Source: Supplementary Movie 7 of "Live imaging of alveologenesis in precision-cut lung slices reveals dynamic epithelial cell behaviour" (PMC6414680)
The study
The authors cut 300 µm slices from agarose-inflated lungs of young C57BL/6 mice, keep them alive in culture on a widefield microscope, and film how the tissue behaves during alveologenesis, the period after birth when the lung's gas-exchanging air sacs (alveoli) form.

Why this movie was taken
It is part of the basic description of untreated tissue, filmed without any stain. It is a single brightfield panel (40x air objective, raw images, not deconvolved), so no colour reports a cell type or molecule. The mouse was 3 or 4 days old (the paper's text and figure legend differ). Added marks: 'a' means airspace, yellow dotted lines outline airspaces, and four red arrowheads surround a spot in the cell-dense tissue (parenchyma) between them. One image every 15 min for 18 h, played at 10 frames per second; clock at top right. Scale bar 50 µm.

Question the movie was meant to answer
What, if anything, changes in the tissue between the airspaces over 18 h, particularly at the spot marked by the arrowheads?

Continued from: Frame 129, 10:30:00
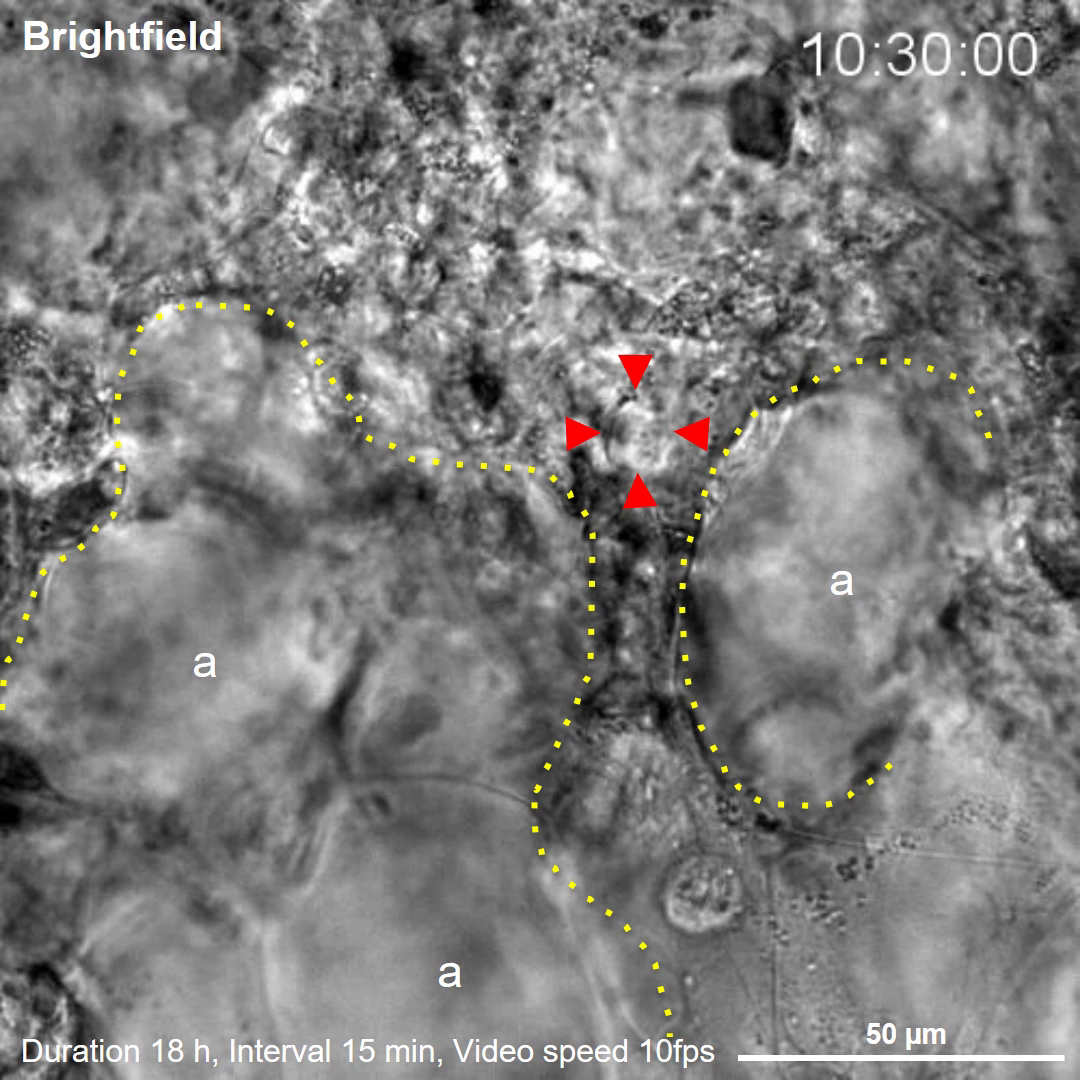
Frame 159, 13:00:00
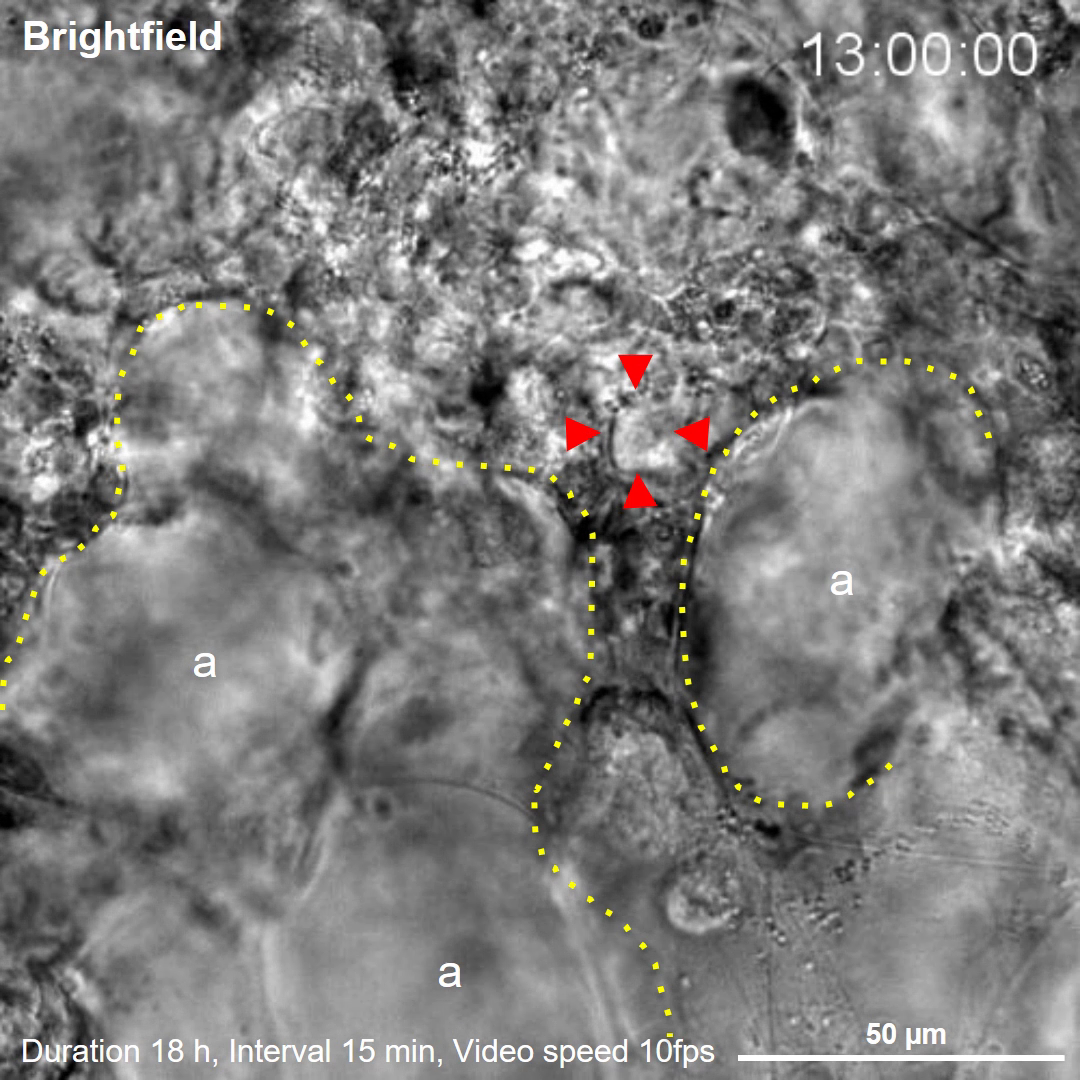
The cells at the marked spot hold the clearing open: it stays pale in every view to 13:00, and no dark body re-enters it. Its left border is broad and blurred from 11:00 until about 12:15, then sharpens by 13:00 into a thin, smooth edge curving around the base, in nearly the same place as the edge first seen at 06:15. The interior, about 10 µm across, loses some of its texture, while granules remain along the upper rim. The clearing barely widens. Surrounding cells have probably drawn apart and flattened along a small cavity, perhaps with fluid filling it. A clear cell or large vacuole remains possible because the right edge is still indistinct. A bright body beside the left arrowhead at 11:00 to 11:30 is transient.

Just below, the wall thickens on its left side at the top of the neck: dark tissue comes to lie inside the outline of the left airspace, and the airspace's bright rim moves inward by about 4 µm. Cells may be bulging there, though a different depth of a sloping wall would look similar. Lower in the neck the width is unchanged.

Above and to the right of the spot, the granular tissue resolves into an oval cluster about 20 µm long, through rearrangement or slight refocusing. Above the left airspace, the compact dark body stays put.

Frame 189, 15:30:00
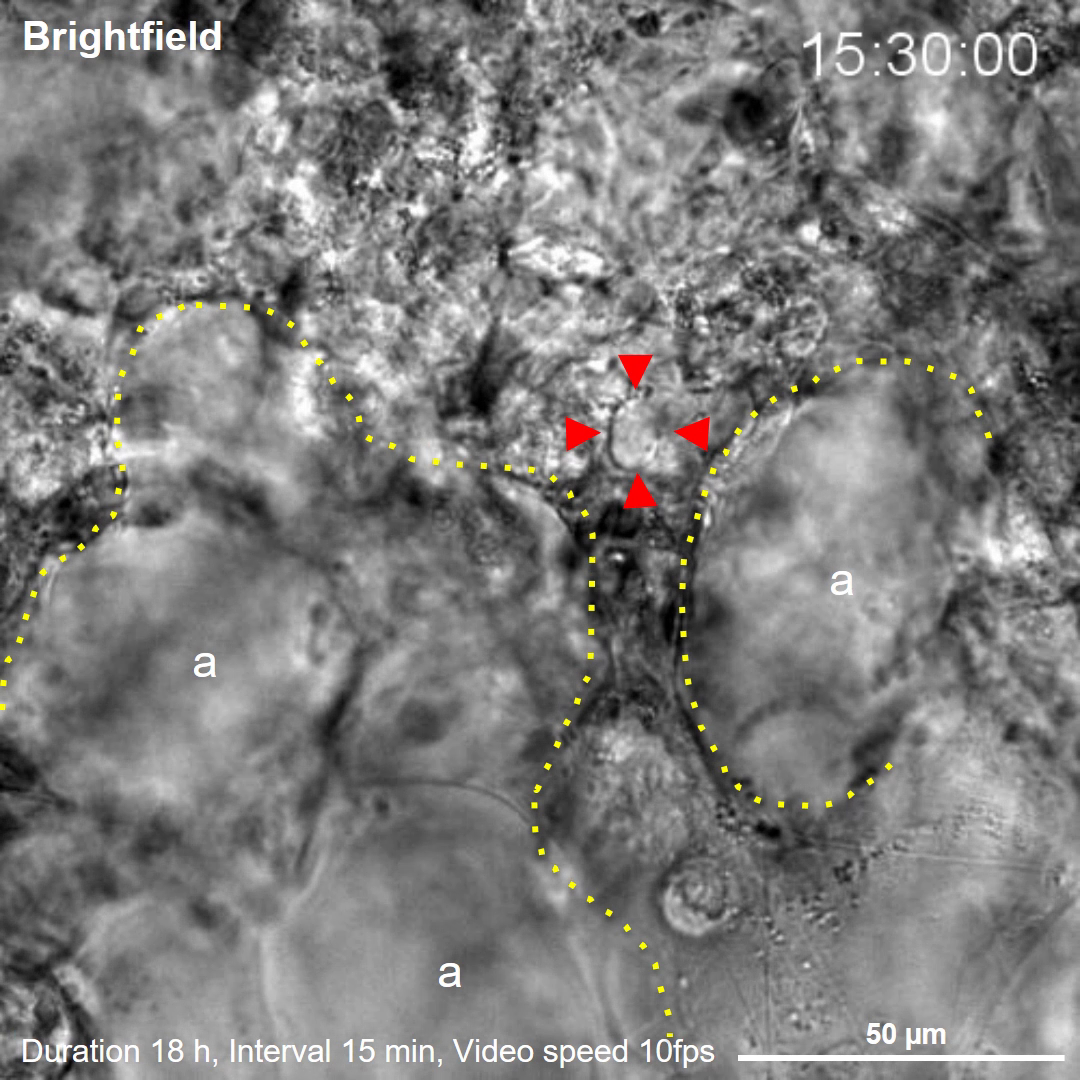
The cells at the marked spot keep the clearing open for another two and a half hours, so a left border has now been seen at this place over more than nine hours, with blurred spells. The border stays thin and continuous, and by 15:30 it curves from the granular upper rim around the base. The width stays near 9 to 10 µm, so the cells are holding a boundary more than enlarging a space. This strengthens the case for a small cavity lined by flattened cells, but the right side still merges with the tissue, and a clear cell or large vacuole remains possible.

Beneath it, material in the neck keeps reorganising: a dark band gathers at the top, while the dark arch at the base becomes patchier by 15:30, through cell movement or a focal shift. The left airspace's rim beside the top of the neck stays several micrometres inside its outline and gains a sharp, smooth edge, so the wall remains thicker there. Above the left airspace, the compact dark body draws out into a streak, consistent with a cell elongating. The large dark disc becomes a smaller dark body with a paler lobe around 14:15, further evidence against a single red cell. The right airspace border holds.

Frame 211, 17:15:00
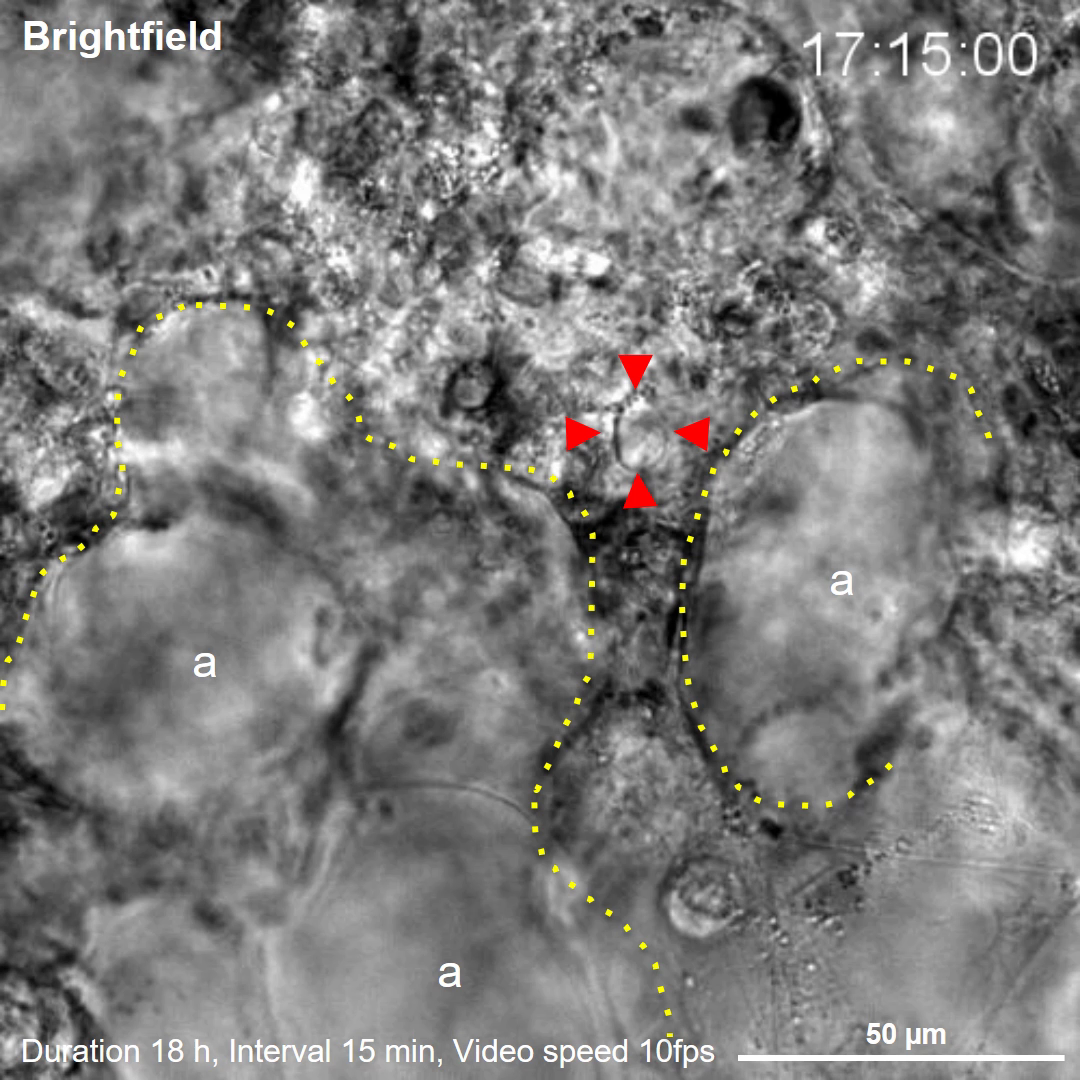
The cells around the clearing keep its left boundary, seen at this place on and off for eleven hours, and a fainter boundary now faces it on the right. From about 16:30 fine curved lines appear on that side, following the same curve as the base, so the clearer part becomes an oval roughly 8 by 10 µm. The left edge has also shifted about 1 µm inward since 15:30, so the space is not enlarging and may be slightly smaller. The lines could be the far wall of a cavity, a thin cell or protrusion over it, or the rim of a clear cell or vacuole, so a closed lumen remains unproven.

Above the left airspace, a round, ring-like body about 7 µm across emerges beside the dark streak from about 15:45 and is clear by 16:45, while the dark material withdraws to its upper and right edges. A cell may have rounded up there, or come into focus next to the streak.

The upper rim of the right airspace sharpens, but in the place where a short edge lay at the start, so this shows no inward movement. The left airspace's rim stays inside its outline beside the top of the neck. Lower in the neck the width is unchanged, while its contents reorganise beneath a dark upper band.

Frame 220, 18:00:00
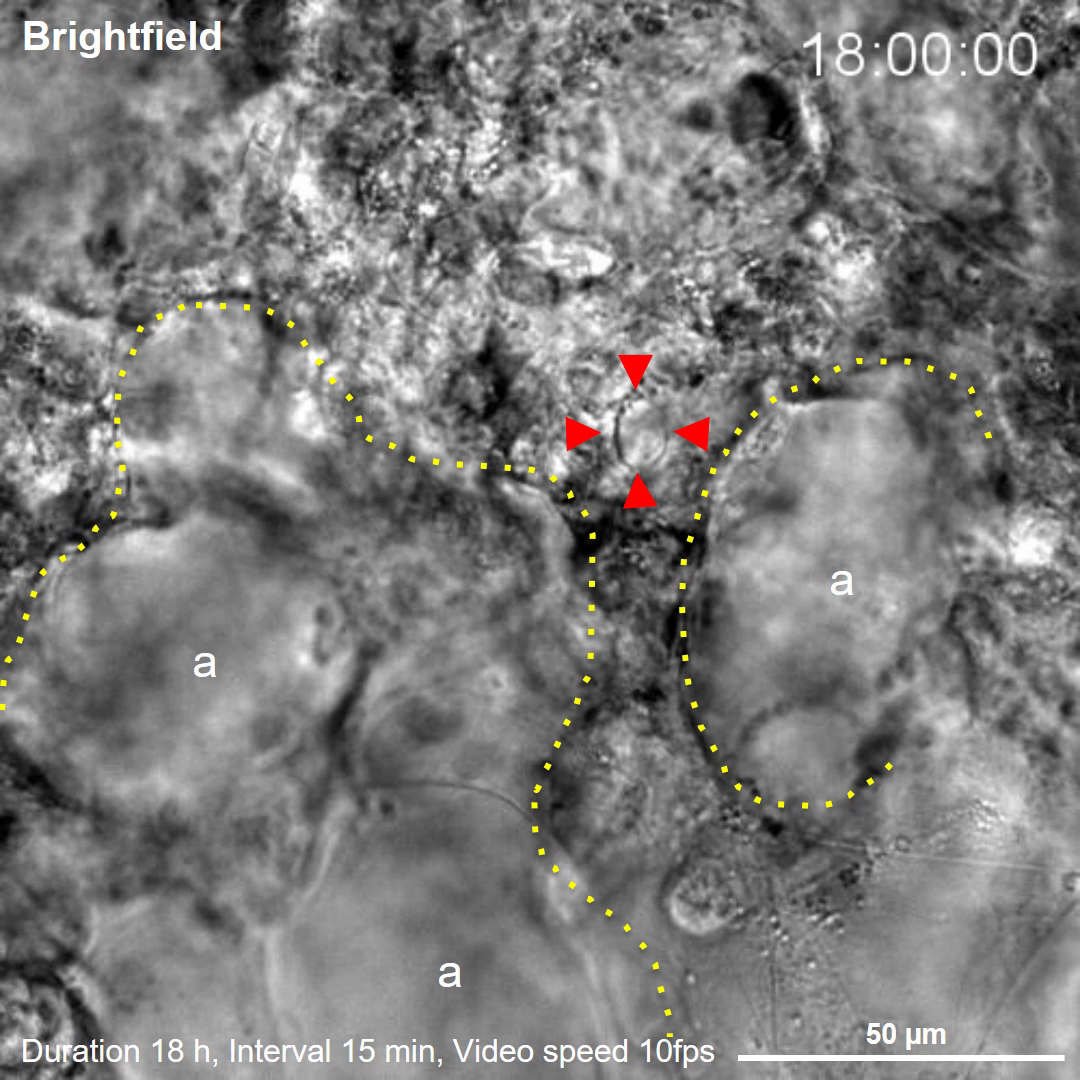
The cells at the marked spot end the movie still holding the clearing, nearly twelve hours after its left border first appeared, with that border and the granular upper rim in place. The fine curved line on the right also persists, so the clearing ends as an oval about 7 to 8 µm wide, bounded on the left and base and faintly on the right; only its upper right blends into the tissue. The movie therefore supports a small, partly bounded cavity within rearranging parenchyma, but a clear cell or vacuole is not excluded, and no connection to an airspace is visible.

Around it, the cells remain motile. The granular cluster up and to the right regroups at nearly every view, and the ring-like body above the left airspace becomes an irregular dark patch by 17:45, so its rounding was brief, or it left focus.

The upper rim of the right airspace looks flatter and sharper by 18:00, but at its earlier position, so this is more likely focus than tissue movement. Beside the top of the neck, the left airspace's rim ends about 4 µm further in than during the first six hours, so the wall has thickened locally or is seen at another depth. Lower in the neck the width is unchanged, and remodelling over 18 h is mostly cell rearrangement within the wall.

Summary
At the start of alveologenesis, thick cellular walls separate wide, simple airspaces. In this unstained slice, without breathing or blood flow, the wall cells rearranged throughout the 18 h while the airspaces largely kept their outlines and the middle of the neck between them stayed about 15 µm wide. At the marked spot, two groups of refractile granules were distinct by about 01:00 and stayed 6 to 7 µm apart to 05:00. A small pale patch on the left at 02:00 to 04:15 was refilled, but the right side became pale from about 04:15 and stayed so. At 06:15 the pale area spread left and gained a thin, curved left border. That border recurred at almost the same place to 18:00, blurred at times, while a dark oval came and went inside it between 08:15 and 10:00. The clearing, about 8 to 10 µm across, did not enlarge; from 16:30 a faint curve also bounded its right side. Just below, the left airspace's rim moved about 4 µm inward between roughly 08:30 and 13:00, so the wall thickened there or was seen at another depth. Actin- and myosin-driven crawling or shape change probably moved the cells, but focus drift affects many details.

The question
The movie answers this partly. It shows that the tissue between the airspaces is not static: material at the marked spot changes, and packed tissue is replaced by a lasting clearing. Compare 00:00 and 03:15, with no border, against 06:15, 07:45, 13:00 and 18:00, where a thin, curved left border surrounds a smoother interior. The best reading is that cells drew apart around a small cavity within the first six hours or so, and then held its boundary for nearly twelve. In a labelled slice from the same study (Supplementary Movie 8), dark areas open between EpCAM-positive cells over about 14 h, which makes such an event plausible here. The right border is faint and late, the upper right never closes, and no link to an airspace appears. A clear cell, vacuole or existing space entering focus therefore remains possible, and nothing shows that it becomes an alveolus.

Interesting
First, a bright, lens-shaped area about 14 µm long lies in the parenchyma above the marked spot. Separate bright patches are already there at 08:30, and they join into a bounded lens by about 13:45 that lasts to 18:00. It could be a second gap, suggesting that openings arise at several sites, or a refractile cell. Confidence is low; z-stacks with membrane dye and a fluid-phase tracer would distinguish them.

Second, a rounded body about 10 µm across, below the right airspace, stays nearly in place while its interior changes: smooth at first, it fills with shifting granules from about 02:00, leaving a clear crescent from about 05:00. It is probably a living cell, perhaps a macrophage with moving vesicles; identity is uncertain. CD45 or F4/80 labelling and a viability dye would test this.

Third, at the lower end of the right airspace, an arc is already visible at 00:00 and bounds a pale, rounded outline about 14 to 16 µm across by 10:30, after a dark oval body in its lower part has gone. It could be wall tissue bulging inward or a neighbouring space coming into focus. Confidence is low; three-dimensional imaging with epithelial labels, with and without myosin inhibition, would help.

